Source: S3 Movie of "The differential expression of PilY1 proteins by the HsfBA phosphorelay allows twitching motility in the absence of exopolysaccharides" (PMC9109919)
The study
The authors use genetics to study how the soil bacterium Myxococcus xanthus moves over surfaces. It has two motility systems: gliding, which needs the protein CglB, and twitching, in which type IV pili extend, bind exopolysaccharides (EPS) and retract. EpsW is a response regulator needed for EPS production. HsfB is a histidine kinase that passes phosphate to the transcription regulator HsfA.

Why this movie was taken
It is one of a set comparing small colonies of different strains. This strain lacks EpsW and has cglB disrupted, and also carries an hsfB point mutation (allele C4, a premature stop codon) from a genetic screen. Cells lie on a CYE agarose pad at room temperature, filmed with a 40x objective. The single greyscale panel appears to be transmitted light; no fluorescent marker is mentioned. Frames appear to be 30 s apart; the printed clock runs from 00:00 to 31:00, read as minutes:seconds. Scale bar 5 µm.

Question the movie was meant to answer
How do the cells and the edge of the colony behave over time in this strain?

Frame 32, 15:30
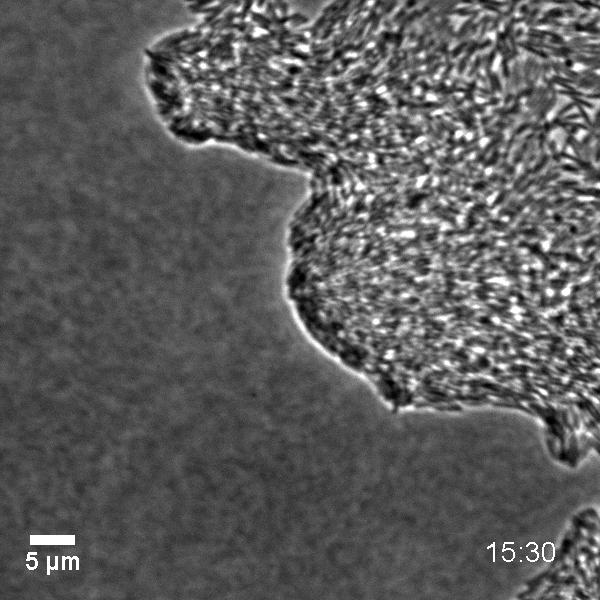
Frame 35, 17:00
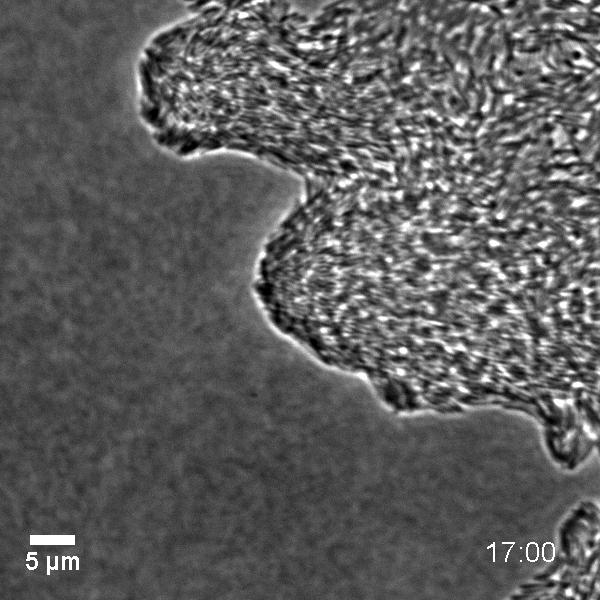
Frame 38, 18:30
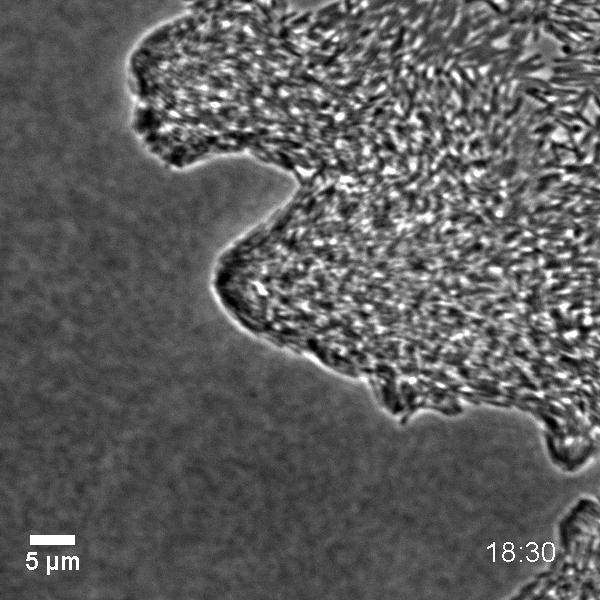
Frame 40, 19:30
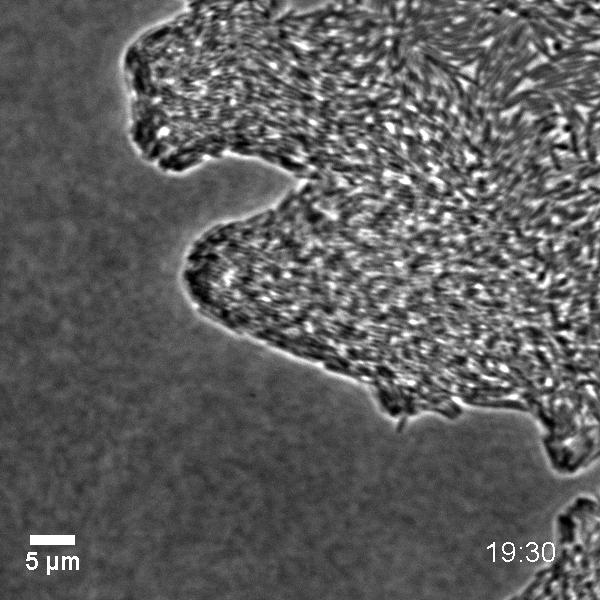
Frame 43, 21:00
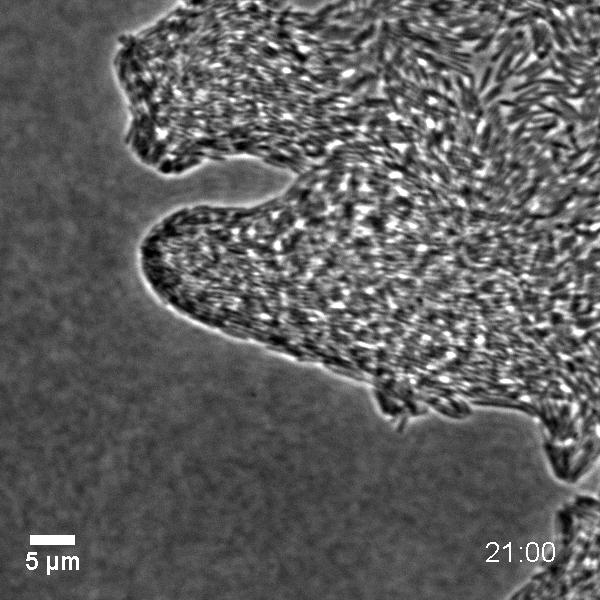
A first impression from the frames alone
One broad stretch of front becomes a fast finger between two stationary margin points. Seen: the front advances fairly evenly until about 15:30. The stretch between two nearly stationary points (bay apex and lower packet) then narrows into a finger, which speeds up to about 3 µm/min by 18:30-22:00 and slows to about 2 µm/min by 26:00. Rod order inside is patchy while speed holds or rises. Established: growth is far too slow for this, and disrupting cglB disables gliding. Inference: an active fingering instability of a pilus-driven, cohesive cell layer, with pinned points setting where and how wide the finger is. The trigger is unknown: a pressure build-up, local loss of surface adhesion or a self-reinforcing supply stream.

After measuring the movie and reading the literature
Bacterial colony edge bulges into a fast finger
In a mutant that has regained pilus-driven movement, one stretch of the colony edge slowed, then shot out as a finger about four times faster; lobes or fingers also appear in three other motile mutants, one movie each, but not in the non-motile parent.

What is missing comes first: no pilA-null version of this suppressor was filmed, there is one finger in one movie, and flow inside the crowd could not be followed. Cause and trigger are therefore untested.

The cells lack a gliding protein and make little exopolysaccharide, yet move because a suppressor mutation restored twitching with pili. The first reader saw one stretch of edge turn into a fast finger. That event is real. The tip crept at 0.8-0.95 µm/min at 12:00-15:00, reached 3.4 at 19:00 and fell to about 2 by 25:00-26:00, with a finger 13-19 µm wide. Agar drift is a few pixels.

Two parts of the description fail. The advance had not been even: the same rows moved at 3.6 µm/min around 05:00 and then slowed, so the finger's speed is not exceptional. Nor were there two fixed points: the lower corner moved with the front and stalled shortly before the finger, while the bay apex kept creeping at about 0.5 µm/min.

Area gained by that stretch rose 2.4-fold from its trough (1.6-fold from an earlier high), while tip speed rose about fourfold, so narrowing alone is not enough. A cap 5-8 µm deep moves at tip speed; behind it, cells change too much in 30 s to follow. Pulling by the tip and feeding from behind cannot be separated. Thinning in the upper right is measurable only late.

Lobes or fingers appear in 3 of 3 other suppressor movies. Four of five other protrusions tracked in S4 and S6 clearly at least doubled their speed; one did not. Only three, all in S6, slowed beforehand, which weakens stall-and-breakout as a rule. The parent edge moves 0.1-0.2 µm net in 31 min. The pilA control is still, but short and in another background.

The paper uses these movies only as evidence of restored motility. Disrupting pilA abolishes spreading of ΔepsW hsfB*C4 on plates (Fig 2A). At colony scale the suppressors make haloes with fairly smooth outlines, not wild-type flares (Fig 1B). Flares in M. xanthus and pilus-driven fingers in cyanobacteria are known.

My reading is intermittent, pilus-driven lobing of a cohesive front, a new case of a known kind. A fingering instability with a selected width is not shown. Stalled flanks may cause the finger or may only be what is left beside a fast region. Cell tracking at a few seconds per frame over many edges, with a pilA-null suppressor on matched pads, would decide.

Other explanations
1. Narrowing of a constant supply. Against: area gain rises 2.4x from its trough. Part of the speed-up; sole cause 0.1.
2. Feeding or pressure from behind. For: area gain rises. Against as trigger: upper-right texture stays 40-43 through onset and falls only late (34 at 30:00), but that is one indirect region and interior flow is unresolved. Main driver 0.35.
3. Tip-led pulling. For: coherent 5-8 µm cap. Against: the cap is where the edge halo dominates the correlation, and the finding is equally expected if the cap is pushed. Main driver 0.35. Not separable from 2.
4. Ordinary speed fluctuation of the front, with no instability. For: the same rows moved at 3.6 µm/min at 04:00-06:00, and other lobes vary twofold or more. Against: a finger of this length forms only once in the movie. 0.5, compatible with 2 and 3.
5. Wetting or agar relief. Against: parent does not move on a similar pad, but pad wetness was not measured. Sole cause 0.08.
6. Growth. Too slow (established knowledge). <0.01.
7. Drift, splice or display artefact. Excluded, <0.01. Absolute µm depend on printed bars of 9 px/µm here and 6 in S4/S5; agar texture differs about 1.6x, which fits a true magnification change, but Methods give one 40x setup.

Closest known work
Nearest: PMC8570273 (opened, passages): flares, branching protrusions at M. xanthus swarm edges on 1.0-1.5% agar, varying by mutant. Same kind of structure; differs in mm and day scale, no onset kinetics, and shape not quantified. Left as new: minute-scale speed and area record of one finger in an EPS-poor suppressor.
PMC9109919 (opened): same movie and colony-scale pilus dependence; no front dynamics.
PMC5736714 (opened, passages): T4P-driven fingers in Synechocystis after crowding at the edge; differs in light bias, slime and 1-3 day scale.
PMC4928896 (opened, passages): S-motility expansion as an EPS-dependent travelling front; the passages found contain no shape instability.
PMC3016331 (searched inside, no match for finger, flare or edge terms): EPS-independent S motility, by abstract.
PMC11754464, PMC11752065: abstracts in search results only.

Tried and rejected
Frame-to-frame PIV and ensemble PIV for a supply stream: interior not resolved, so no claim of absent flow. Contour-normal speed percentiles: mask flicker gave up to 28.7 px/min in the static S1, so not used. First late tip speeds were clipped by a search limit and redone. Rod-size check of scale bars found too few rods. In a check, S4 middle corner, the S5 trace, and late S4 and S6 values are contaminated by neighbours or the frame edge and are not counted. In a check the tip before about 06:30 is the upper lobe and is not used.

